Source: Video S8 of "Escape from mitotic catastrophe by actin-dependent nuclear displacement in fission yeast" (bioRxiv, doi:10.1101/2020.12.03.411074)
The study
The authors follow the position of the nucleus in living fission yeast (Schizosaccharomyces pombe) cells blocked in mitosis, and test what the cytoskeleton contributes to it, using temperature-sensitive mutants, gene deletions and drugs.

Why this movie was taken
It is one of a set testing different actin and myosin genes. The strain is cut7-22 myo2-E1 myo51Δ. Cut7 is a Kinesin-5 needed for bipolar spindle assembly, and its inactivation at 36°C causes mitotic arrest. Myo2 is a type II myosin and Myo51 a type V myosin; earlier work links both to mitotic actin cables and the contractile ring. Cells were grown at 27°C and held at 36°C for 2 h before imaging. Green: Cut11-GFP (nuclear envelope; Cut11 is also found at mitotic spindle pole bodies). Magenta: mCherry-Atb2 (α2-tubulin, microtubules). Overlap looks white. Actin and the cell outline are not labelled. Single panel; the printed clock runs from 0 to 40 min. Frame interval and scale are not given.

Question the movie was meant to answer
Where is the nucleus along the cell axis over time when these two myosins are impaired in a cut7-22 cell?

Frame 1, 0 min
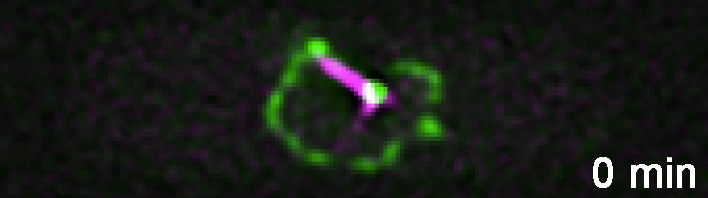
Fission yeast divides by closed mitosis: the nuclear envelope stays in place while the spindle assembles inside the nucleus, between spindle pole bodies embedded in the envelope. Interphase cells centre the nucleus by microtubules pushing on the cell tips, but these cytoplasmic bundles disassemble at mitotic entry, raising the question of what holds the nucleus then. Loss of the Kinesin-5 Cut7 prolongs this state, because spindle poles fail to separate properly and cells arrest. Here Myo2 and Myo51 are impaired too, so the movie tests whether actomyosin influences nuclear position during arrest.

This cell appears mitotic: tubulin is concentrated in one short, intense bundle within the nuclear outline, with no long cytoplasmic bundles, and Cut11 forms bright foci at both bundle ends. One focus lies on the nuclear rim; the other, overlapping tubulin, projects inside the outline, probably on the envelope's upper or lower face. The foci may be two separated poles of a short spindle, but one could be Cut11 gathered where a monopolar bundle meets the envelope. Fainter microtubules fan from the inner focus, and another Cut11 spot of unclear identity sits on the rim. The nucleus is single and somewhat angular. The cell outline is unlabelled, but faint background fluorescence marks the cytoplasm and puts the nucleus close to mid-cell, within about 2% of the cell length.

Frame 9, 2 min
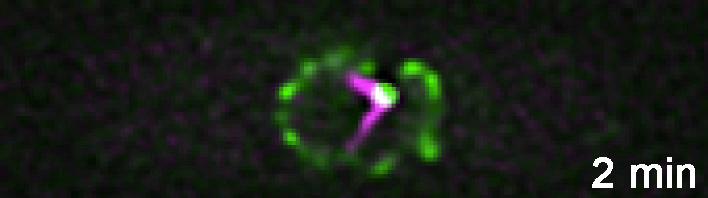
The spindle now looks monopolar: microtubules splay in a V from a single bright Cut11 focus, as expected if the duplicated spindle pole bodies stay together without Kinesin-5 to slide their microtubules apart. Within 2 min, the bundle that reached the nuclear rim has shortened to roughly half its length, while the faint second arm has become longer and brighter. This fits dynamic microtubules growing and shrinking from one pole, although tilting out of focus could contribute.

The Cut11 focus at the far end of the old bundle is no longer seen, which weakens the earlier idea of two separated poles. That focus was more likely envelope gathered where microtubule tips pushed on it: the corner there has disappeared and the nucleus has rounded, as a flexible envelope would once the push was released. The nucleus as a whole has barely shifted along the cell, so these intranuclear forces have so far changed its shape more than its position.

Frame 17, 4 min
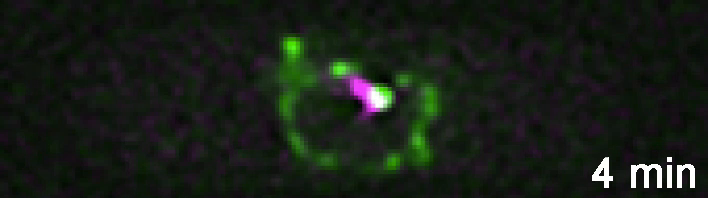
The monopolar spindle keeps remodelling: within 2 min the longer arm has collapsed to a stub at the pole while its partner keeps nearly the same length. Loss of one arm alone fits independent catastrophe and shrinkage of its microtubules, although tilting out of focus remains possible. The bright Cut11-marked pole hardly moves, so it probably stays anchored in the envelope as its microtubules turn over.

The surviving arm ends against a small Cut11 focus that looks like part of the rim, and no point is raised there. Instead the envelope puts out a protrusion, capped by a second Cut11 focus, well beyond that arm's visible end. The protrusion lies roughly along the arm's direction, so a microtubule too thin to detect may be pushing it out. With no tubulin arm seen inside it, however, excess membrane or an outside force is also possible, and the earlier link between envelope corners and microtubule pushing remains unproven. The main body of the nucleus stays in place along the cell axis, so the deformation is still local.

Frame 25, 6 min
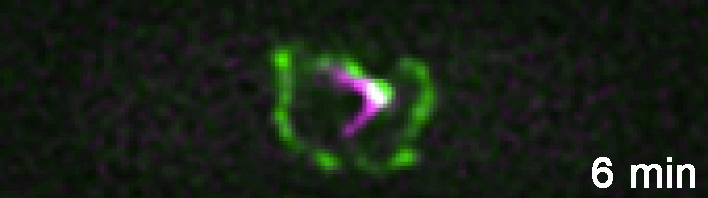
The monopolar spindle regrows the arm it had lost: within 2 min the stub has become a thin bundle, restoring the V, while its partner persists and looks slightly longer. Regrowth from the same bright Cut11-marked pole supports dynamic microtubules that shrink and are rebuilt there, although tilting back into focus could give the same picture. The new arm ends inside the nucleus, well short of the opposite envelope.

The narrow protrusion has broadened into a corner, still capped by Cut11, above a straightened side of the nucleus. The surviving arm runs along the rim roughly toward it but stops short, so the cause of this deformation remains open.

The rim can now be followed sloping down to the pole, with a lobe rising beyond it; the lobe and the low-lying pole were already present at the start. This makes a position on the nuclear rim, in a dent, more likely than the upper or lower face suggested then. What makes the dent is unclear. The nucleus still changes shape with little net movement along the cell.

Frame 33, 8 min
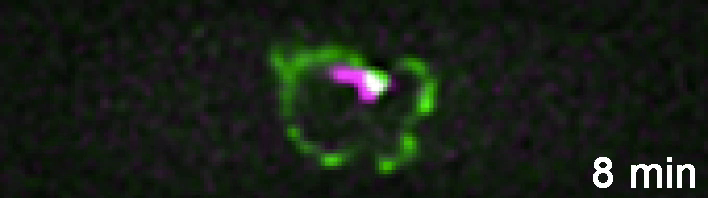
The monopolar spindle loses the same arm a second time: the thin bundle rebuilt by 6 min is again only a stub at the pole. Repeated growth and loss while its partner persists strengthens the case for dynamic instability over simple tilting. The persistent arm is about as long as before but brighter, perhaps because it contains more microtubules or lies flatter in focus.

The Cut11-marked pole has moved slightly outward, making the dent around it shallower. Since the lost arm had ended short of the opposite envelope, this shift is more likely envelope relaxation than a change in microtubule pushing. The far corner keeps a small nub but has lost its bright Cut11 cap, and the adjoining envelope has rounded. The persistent arm now points almost directly at this nub but still stops well short. The lobe beyond the pole has gained an indentation on its lower side, of unknown cause. The nucleus continues to deform without clear displacement along the cell.

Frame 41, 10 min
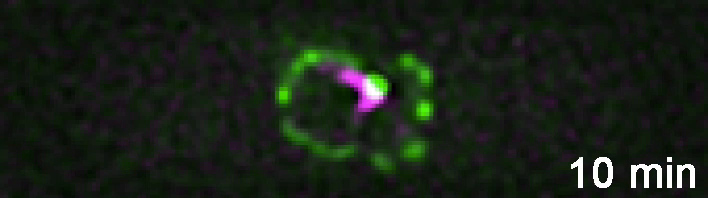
The monopolar spindle starts to rebuild its shorter arm for a second time: the stub at the pole is slightly longer and trails a faint tubulin extension into the nucleus. This modest regrowth from the same Cut11-marked pole again fits dynamic microtubules. The persistent arm now tapers into a faint tip that comes close to the envelope, probably because only a few of its microtubules extend beyond the main bundle.

Even so, the envelope has lost its small nub, and that end of the nucleus is now smoothly rounded. Rounding as the arm approaches weakens the idea that this arm was pushing out the corner, although a brief or weak contact might not deform the membrane. The lobe beyond the pole has a less distinct indentation, but Cut11 is patchy there, so part of the envelope may lie out of focus. Both ends of the nucleus stay nearly where they were, so its position along the cell still holds over these 10 min despite continued reshaping.

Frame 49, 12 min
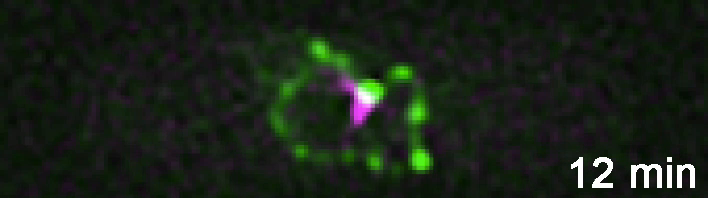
The monopolar spindle swaps its dominant arm. The arm that had persisted since 2 min has faded to a thin, faint strand, while the one that had twice collapsed is now a short, thick bundle reaching into the nucleus. Both still converge on the same Cut11-marked pole, so microtubules on each side probably shrink and regrow independently, although tilting could dim the fading arm.

As that arm thins, the envelope again forms a pointed corner capped by Cut11, roughly in line with the faint strand. This revives the pushing idea that the 10 min note weakened: a few long microtubules may deform the membrane better than a thick bundle that stops short. The strand cannot be followed to the cap, however. The lobe beyond the pole has also sharpened into a Cut11-rich corner with no visible microtubule leading to it, so membrane excess or outside forces remain possible.

The pole moves slightly inward, but the nucleus as a whole stays nearly in place along the cell.

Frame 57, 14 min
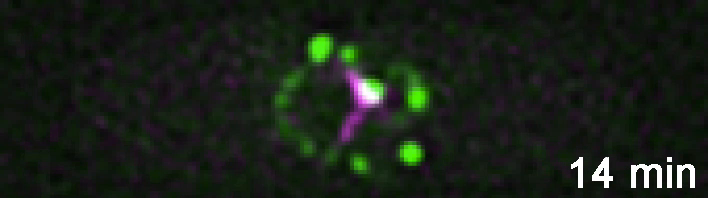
The monopolar spindle redistributes its microtubules again. The arm that was a short, thick wedge at 12 min is now a longer, thinner bundle reaching close to the envelope, while its faded partner has become brighter, restoring the V. This fits a few microtubules elongating as others shrink, though a change in tilt could contribute. The Cut11-marked pole hardly moves, so it still appears anchored.

Neither arm now clearly explains the envelope's shape. The brighter arm has swung away from the Cut11-capped corner toward a smaller neighbouring focus, and the longer arm approaches envelope that shows no outward point. This again weakens the pushing idea revived at 12 min.

Cut11 now stands out as several strong, separate foci, with the rim between them dim or missing, especially in the lobe beyond the pole. Cut11 may be clustering, or the intervening membrane may have left focus; the gaps need not mean rupture. The nucleus looks slightly shorter along the cell, but its centre has barely shifted.

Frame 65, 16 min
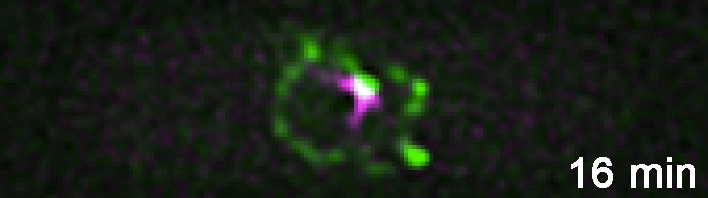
The monopolar spindle keeps redistributing its microtubules and now also reorients them. The longer arm has shortened and stops well inside the nucleus, while its partner has swung further toward the far end, with a short bright base and a faint strand extending almost to the envelope. Such swings fit microtubules pivoting at the pole or being replaced at new angles. The Cut11-marked pole has shifted by only 1–2% of the cell length, toward the far end and slightly outward, and now adjoins a clear stretch of rim, supporting its position in the envelope.

The rim at the far end is more continuous and several Cut11 foci have dimmed, which argues against lasting rupture there and favours transient clustering or a focus change. Gaps remain around the lobe, whose brightest corner persists with no microtubule leading to it. The faint strand heads just beside the other Cut11-marked corner, so pushing there remains possible but unproven. Both ends of the nucleus stay nearly where they were along the cell.

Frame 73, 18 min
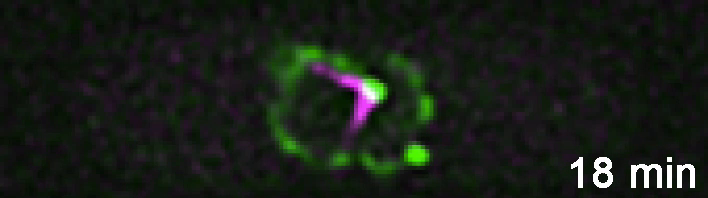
The monopolar spindle now extends both arms at once, rather than one at the expense of the other. The faint strand toward the far end has become a continuous bundle reaching almost to the envelope, and its partner has lengthened to a tapering tip near the opposite rim. Net growth of microtubules from the one Cut11-marked pole probably explains this, although a flatter orientation would also brighten both arms.

The pole has shifted slightly, roughly away from the tip of the far-end arm. That would fit the arm pushing back on its own anchor, but the shift is small. The envelope near that tip has blunted from a point into a broader Cut11-rich edge, so contact there, if any, is not drawing out a protrusion.

The lobe's rim is rounder and more continuous, further evidence against lasting rupture. A small notch now separates it from the main body, near the shorter arm's tip; its cause is unclear. The nucleus keeps its place along the cell.

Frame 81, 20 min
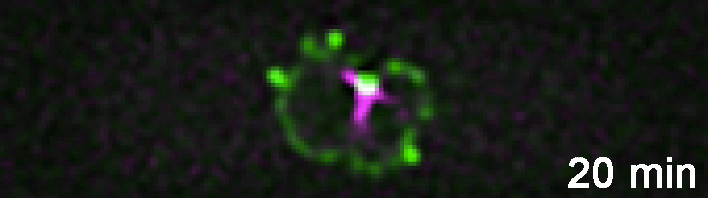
The monopolar spindle loses its far-end arm again: the bundle that reached almost to the envelope at 18 min is now a short stub. Its partner remains but no longer tapers as close to the opposite rim, and a faint tubulin strand now extends toward the lobe beyond the pole, the first clear sign of microtubules heading there. Rapid shrinkage with new growth from the same Cut11-marked pole probably explains this, although tilting could contribute.

The pole shifts by no more than about 1% of the cell length, too little to tell whether losing the arm released a push on it.

The envelope beside the lost arm now bulges outward between Cut11 foci, and another focus caps the far-end corner. No tubulin reaches these sites, so membrane excess, outside force or brief pushing between time points are all possible. The lobe keeps its Cut11-rich corner, but the faint strand does not clearly reach it. The nucleus changes outline without moving noticeably along the cell.

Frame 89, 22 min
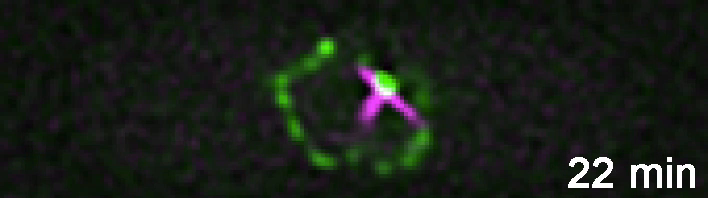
The monopolar spindle now sends out three distinct arms. The faint strand toward the lobe has become a clear bundle whose tip meets the Cut11-marked envelope, confirming that microtubules grow that way too. Meanwhile, the far-end stub has lengthened slightly to a faint patch of rim, and the central arm has shortened and swung toward the far end. Growth and pivoting at one pole probably explain this, although tilting could contribute.

The pole has shifted toward the lobe. Pushing by the new arm should have driven it the other way, so push from the far-end arm, envelope relaxation or nuclear rotation is more likely.

The lobe's long-lived Cut11 corner is gone, and the rim there is smooth even where the new arm arrives, so contact alone need not raise a protrusion. The far end has also lost its bulge and become straight-sided, with one Cut11-capped corner and no tubulin reaching it. The lobe's upper rim has dimmed, perhaps by leaving focus. The nucleus still keeps roughly the same place along the cell.

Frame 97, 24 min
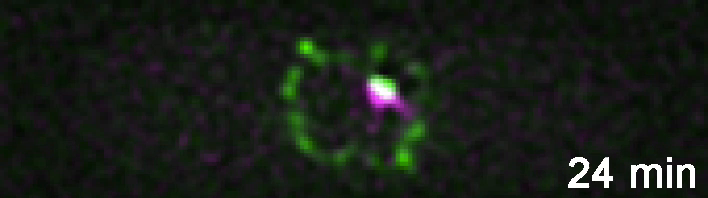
The monopolar spindle has contracted to its most compact form so far. Of the three arms seen at 22 min, the far-end one has disappeared, the central one has shrunk to faint traces, and the lobe arm is a short, dim strand. The remaining tubulin lies in a bright mass at the Cut11-marked pole. Near-simultaneous catastrophe and shrinkage probably explains this, although some microtubules may now point out of focus.

The pole barely moves as its arms are lost, so it does not seem to depend on their steady push to stay in place; anchorage in the envelope would account for this. A separate, dimmer Cut11 focus now lies just outside the pole, without a tubulin arm.

The far-end rim has drawn in and rounded, leaving the nucleus about a tenth shorter along the cell, while its Cut11-capped corner persists and has shifted toward that end. The lobe also gains a brighter, pointed Cut11 corner beyond the faint strand's visible end. Corners present with so little tubulin favour membrane excess or outside force, though undetected microtubules remain possible. The rim is again patchy. The centre of the nucleus moves by less than 1% of the cell length, which suggests that extended intranuclear arms are not needed to hold it there, at least briefly.

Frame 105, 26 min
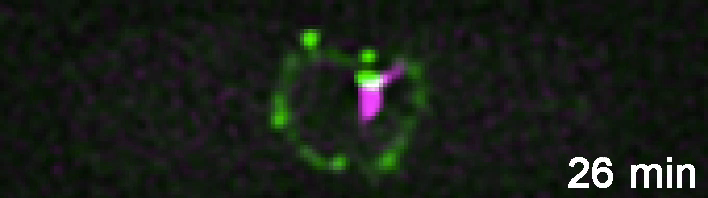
The monopolar spindle recovers from its compact state within 2 min, rebuilding a short, thick central bundle and a thin arm toward the lobe's upper rim, while the strand to the lobe's other side disappears. Such rapid recovery from the same Cut11-marked pole suggests that the pole still nucleates or stabilises microtubules after near-total shrinkage, although some may have returned to focus.

The pole has shifted toward the far end and slightly outward. The thin arm's tip lies close to the lobe envelope, so its push could explain the first component but not the second; envelope relaxation may contribute. The Cut11 focus outside the pole has brightened and now nearly touches it, still without a tubulin arm. It has shifted along the cell in the same direction as the pole, and could be rim membrane or an associated structure.

The lobe has lost its pointed corner and rounded, whereas the far-end Cut11 cap now stands beyond the dim rim, perhaps on a thin protrusion, with no microtubule leading to it. The far-end rim has moved slightly outward, but the nucleus has not clearly shifted along the cell.

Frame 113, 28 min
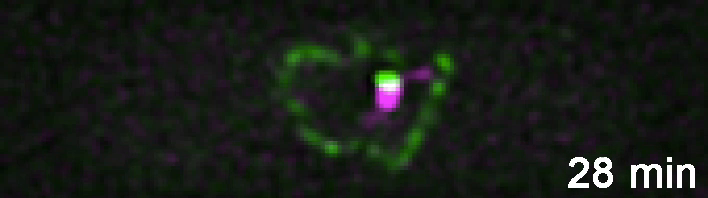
The monopolar spindle and the lobe side of the nucleus shift together along the cell, the first noticeable displacement in this series: the nuclear centre moves by about 3% of the cell length. The Cut11-marked pole and lobe rim move away from the far end, whose own rim follows less, so the nucleus lengthens as well as shifting. A single step this small could also reflect reshaping or rotation.

The arm toward the lobe is longer, though fainter near the pole, and its tip points between two Cut11 foci at a newly drawn-out corner. This is among the better evidence for microtubule pushing on the envelope. Recoil alone should drive the pole the other way, however, so an additional force or envelope relaxation is likely. The central bundle has shortened, leaving a faint strand angled toward the far end.

The far-end Cut11 cap has disappeared without tubulin nearby. Two dimmer Cut11 foci now lie outside the pole's side of the nucleus: one directly beyond the shifted pole, the other near the earlier focus. The earlier focus may therefore have followed the pole or stayed behind, so rim membrane and a pole-associated structure both remain possible. The opposite rim keeps a shallow step, of unknown cause.

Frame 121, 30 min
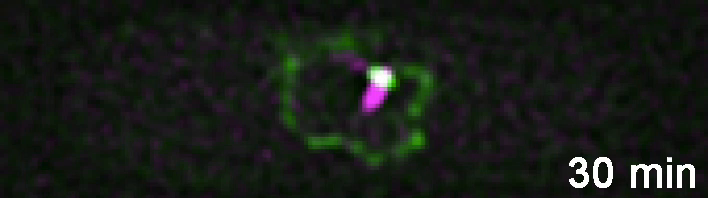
The nucleus largely reverses its one displacement: the lobe rim retracts toward the far end while the far-end rim stays nearly in place, leaving the nucleus shorter. The shift at 28 min was therefore mainly transient stretching of the lobe side rather than lasting movement along the cell.

The monopolar spindle has lost its arm toward the lobe, and the drawn-out corner it pointed to is gone. Collapse of both within 2 min strengthens the case that microtubules were pushing there, though rotation or a focus change could contribute. The Cut11-marked pole also moves slightly toward the far end, so envelope tension probably draws the lobe side back; simple recoil from the lost arm would have moved the pole the other way.

A thin new arm now approaches the upper rim on the far-end side without a clear protrusion, while the central bundle has pivoted toward that end. Rim now appears to run from the pole into the lobe, further supporting the pole's position in the envelope.

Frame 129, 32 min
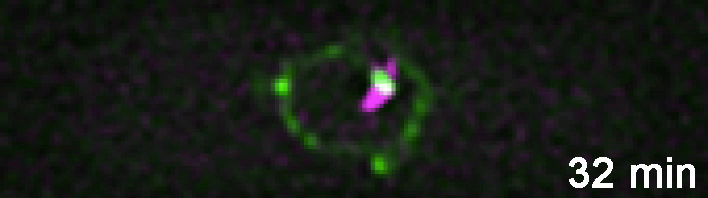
The arrested nucleus relaxes into its roundest outline for some time: the lower notches and the separate lobe disappear, while the main rim at both ends keeps its place along the cell. The lobe was therefore a reversible deformation of one nucleus, not a fragment being pinched off.

The monopolar spindle has lost its thin arm toward the upper far-end rim and gained a short stub on the pole's outer side, reaching about as far as the nearby rim. The pole has moved slightly inward and now sits inside a faint rim that bows past it. Pushing by the stub could separate pole and rim, but nuclear rotation, with the pole now on an upper or lower face, fits as well; a cytoplasmic microtubule is also possible. The central bundle persists, tilted further toward the far end.

Cut11 is concentrated in two strong foci, at the far end and just beyond the dim lower rim, and a faint Cut11 patch lies further out beyond the far-end focus, perhaps marking a thin protrusion. No tubulin reaches any of them, so microtubule pushing does not readily explain them.

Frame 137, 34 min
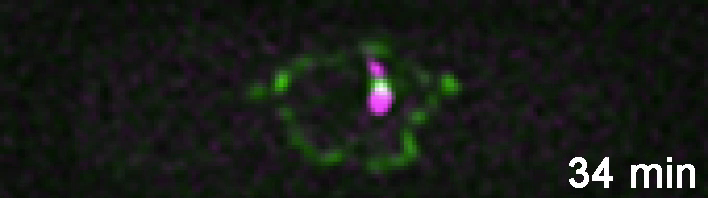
The arrested nucleus loses its rounded outline within 2 min, so the relaxation at 32 min was only temporary. The lobe side now extends to a pointed, Cut11-capped corner with concave rim below it, and the faint Cut11 patch beyond the far-end focus has become a distinct spot, probably marking a short protrusion. No tubulin reaches either site, so excess membrane, an outside force or undetected microtubules remain possible. The main body of the nucleus keeps its place along the cell.

The monopolar spindle has lengthened its outer stub, which now tilts toward the far end and almost meets a Cut11-marked, slightly raised stretch of rim. The Cut11-marked pole itself has hardly moved, so if this arm is pushing, it is raising the rim rather than driving the pole inward; rotation could also contribute. Because the arm appears to end at the rim, an intranuclear microtubule now seems likelier than a cytoplasmic one. The opposite bundle is shorter and rounder and has swung away from the far end, through pivoting, shrinkage or tilting.

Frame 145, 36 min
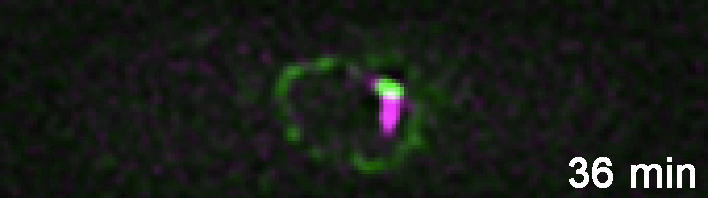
The arrested nucleus rounds up again as the lobe side retracts: its pointed, Cut11-capped corner is lost, leaving only a faint haze outside the new rim, and the Cut11 spot beyond the far end also disappears. The main far-end rim stays in place, so this is again shape recovery rather than movement along the cell. No tubulin had reached either site, so their cause remains unresolved.

The monopolar spindle has lost its outer stub, and the rim above it has come inward without its bright cap, though a dim arc still lies outside the pole. Their joint change supports pushing by that arm, although rotation could also contribute. The Cut11-marked pole shifts toward the lobe by about 2% of the cell length and does not move outward, so it is the envelope that settles back toward the pole. Its contact with the rim is uncertain, because image processing darkens a halo just outside the bright pole. The pole's Cut11 signal is broader and brighter, perhaps from better focus, adjoining membrane or two unseparated poles side by side. The opposite bundle has nearly doubled in length, through growth or a flatter tilt, but ends short of the lower rim; a very short, faint strand also leaves the pole on the far-end side.

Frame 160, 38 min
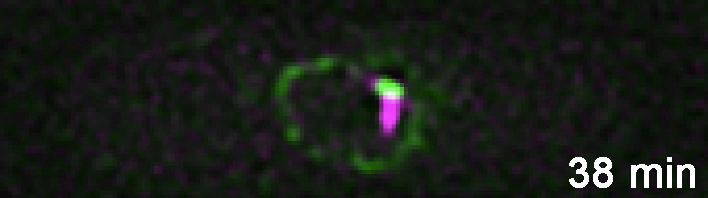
The clock advances to 38 min, but the nucleus, the monopolar spindle and even the background noise match the 36 min image, so this is almost certainly the same exposure shown twice rather than a new observation. It therefore gives no evidence that the spindle has paused. The Cut11-marked pole, its single thick bundle and the rounded lobe side are simply the state already described, and a real standstill would be surprising in a spindle that has changed its arms at every earlier time point.

The nucleus's unchanged place along the cell likewise cannot count as further support for stable positioning in this myosin-impaired cell. The image could belong to either time, so the retraction of the lobe side and the loss of the outer stub reported at 36 min may have taken up to 4 min rather than 2.

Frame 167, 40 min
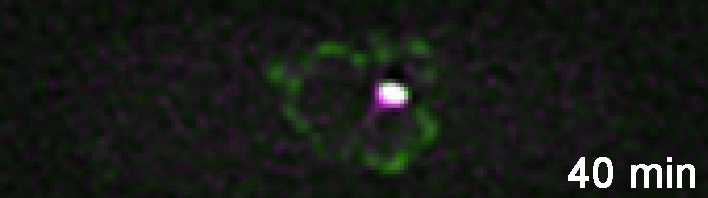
The monopolar spindle is compact again: its thick bundle has given way to a bright tubulin spot overlapping the Cut11-marked pole, with one faint strand angled toward the lower rim on the far-end side. Microtubules may have shrunk, but tubulin is now much stronger at the pole itself, so the bundle may instead be seen nearly end-on. Because the 38 min image repeats 36 min, this change may have taken up to 4 min.

The rounded envelope has become lobed once more. The upper rim has moved outward with patchy Cut11 beyond the pole, which has itself barely moved and so lies deeper inside the outline, and a Cut11 focus projects at the far end with no tubulin reaching it. Rotation could explain part of this; the cause of the projection remains unresolved.

Across 40 min, the nucleus deforms repeatedly but shows little lasting movement along the cell. Faint background fluorescence marks both cell tips, and between them the nucleus stays central, about 3% of the cell length off at most (28 min). In this one cell, impaired Myo2 and absent Myo51 therefore do not visibly destabilise nuclear position, but a single central nucleus cannot show whether they normally hold it or move it.

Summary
Fission yeast keeps its nuclear envelope during mitosis, and the spindle forms inside it from spindle pole bodies set in that envelope. Without working Kinesin-5, the poles fail to separate. The 0 min bundle, with Cut11 at both ends, briefly suggested two poles, but from 2 min microtubules radiated from one Cut11-marked pole. Its arms kept changing: one collapsed, regrew and collapsed again between 2 and 8 min, dominance switched at 12 min, and three arms were present at 22 min. Most tubulin drew back to the pole at 24 min, then arms returned by 26 min. Some changes may reflect tilting.

The envelope repeatedly formed and lost Cut11-rich corners and a lobe beyond the pole. The lobe stretched at 28 min, retracted at 30 min, smoothed out at 32 min and reappeared as a point at 34 min. At 40 min the nucleus was lobed again, with tubulin compact at the pole. The 38 min image repeats 36 min. Rim Cut11 signal fell by roughly 40% over the movie, probably by bleaching, so late gaps in the rim are weak evidence about the membrane.

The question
The movie answers this for one cell: the nucleus stays central for 40 min. The cell outline is not labelled, but faint background fluorescence marks steady tips. The nuclear centre lies within about 2% of the cell length from mid-cell, apart from about 3% at 28 min, when the lobe side stretched; that shift had largely reversed by 30 min.

What this says about the myosins is less clear. In a companion *cut7-22* cell with both myosins intact, the nucleus starts central and ends about a tenth of the cell length away after 44 min, which fits the myosins helping to displace it. However, another *cut7-22* cell in the set keeps its nucleus central until it is cut, and the study counts 30 of 57 cells displaced and 27 of 57 central. One central nucleus is therefore expected about half the time. The study also finds that displacement begins close to contractile ring assembly. Actin is not labelled here, so whether this cell reached that stage is unknown; *myo2-E1* is defective in ring assembly at the restrictive temperature (PMC5344676). Movement during the earlier 2 h at 36°C is also unknown.

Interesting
First, the arms at one pole grow and shrink separately, and recover quickly at 24–26 min. This suggests local dynamic instability with continued nucleation at the pole. Confidence is moderate because of tilting; fast 3D imaging with a plus-end marker would test it.

Second, envelope corners may have more than one cause. A corner disappeared together with a microtubule arm at 28–30 min, and raised rim came in as an arm was lost at 34–36 min, suggesting pushing; microtubule ends without a spindle pole body can draw out nuclear tethers in other fission yeast mutants (PMC1993828). Yet other corners had no visible tubulin (24, 34 and 40 min), and some arms met the rim without raising a point (4 and 22 min). Excess membrane is plausible, because closed mitosis normally expands the envelope through fatty-acid synthesis (PMC4813296), as is outside force. Confidence is moderate for pushing and low for the alternatives. Depolymerising microtubules, reducing lipid synthesis and removing actin cables, each separately, would distinguish them.

Third, the pole often sits in a recess between the main body and the lobe (6 and 20 min), although at 32 and 40 min it lies inside the outline instead. Microtubules may draw it inward through attached chromosomes, the envelope may fold around a fixed anchor, or the nucleus may rotate. Confidence is low, partly because image processing darkens the rim next to the bright pole; 3D imaging with kinetochore, chromatin and second spindle-pole markers would help.

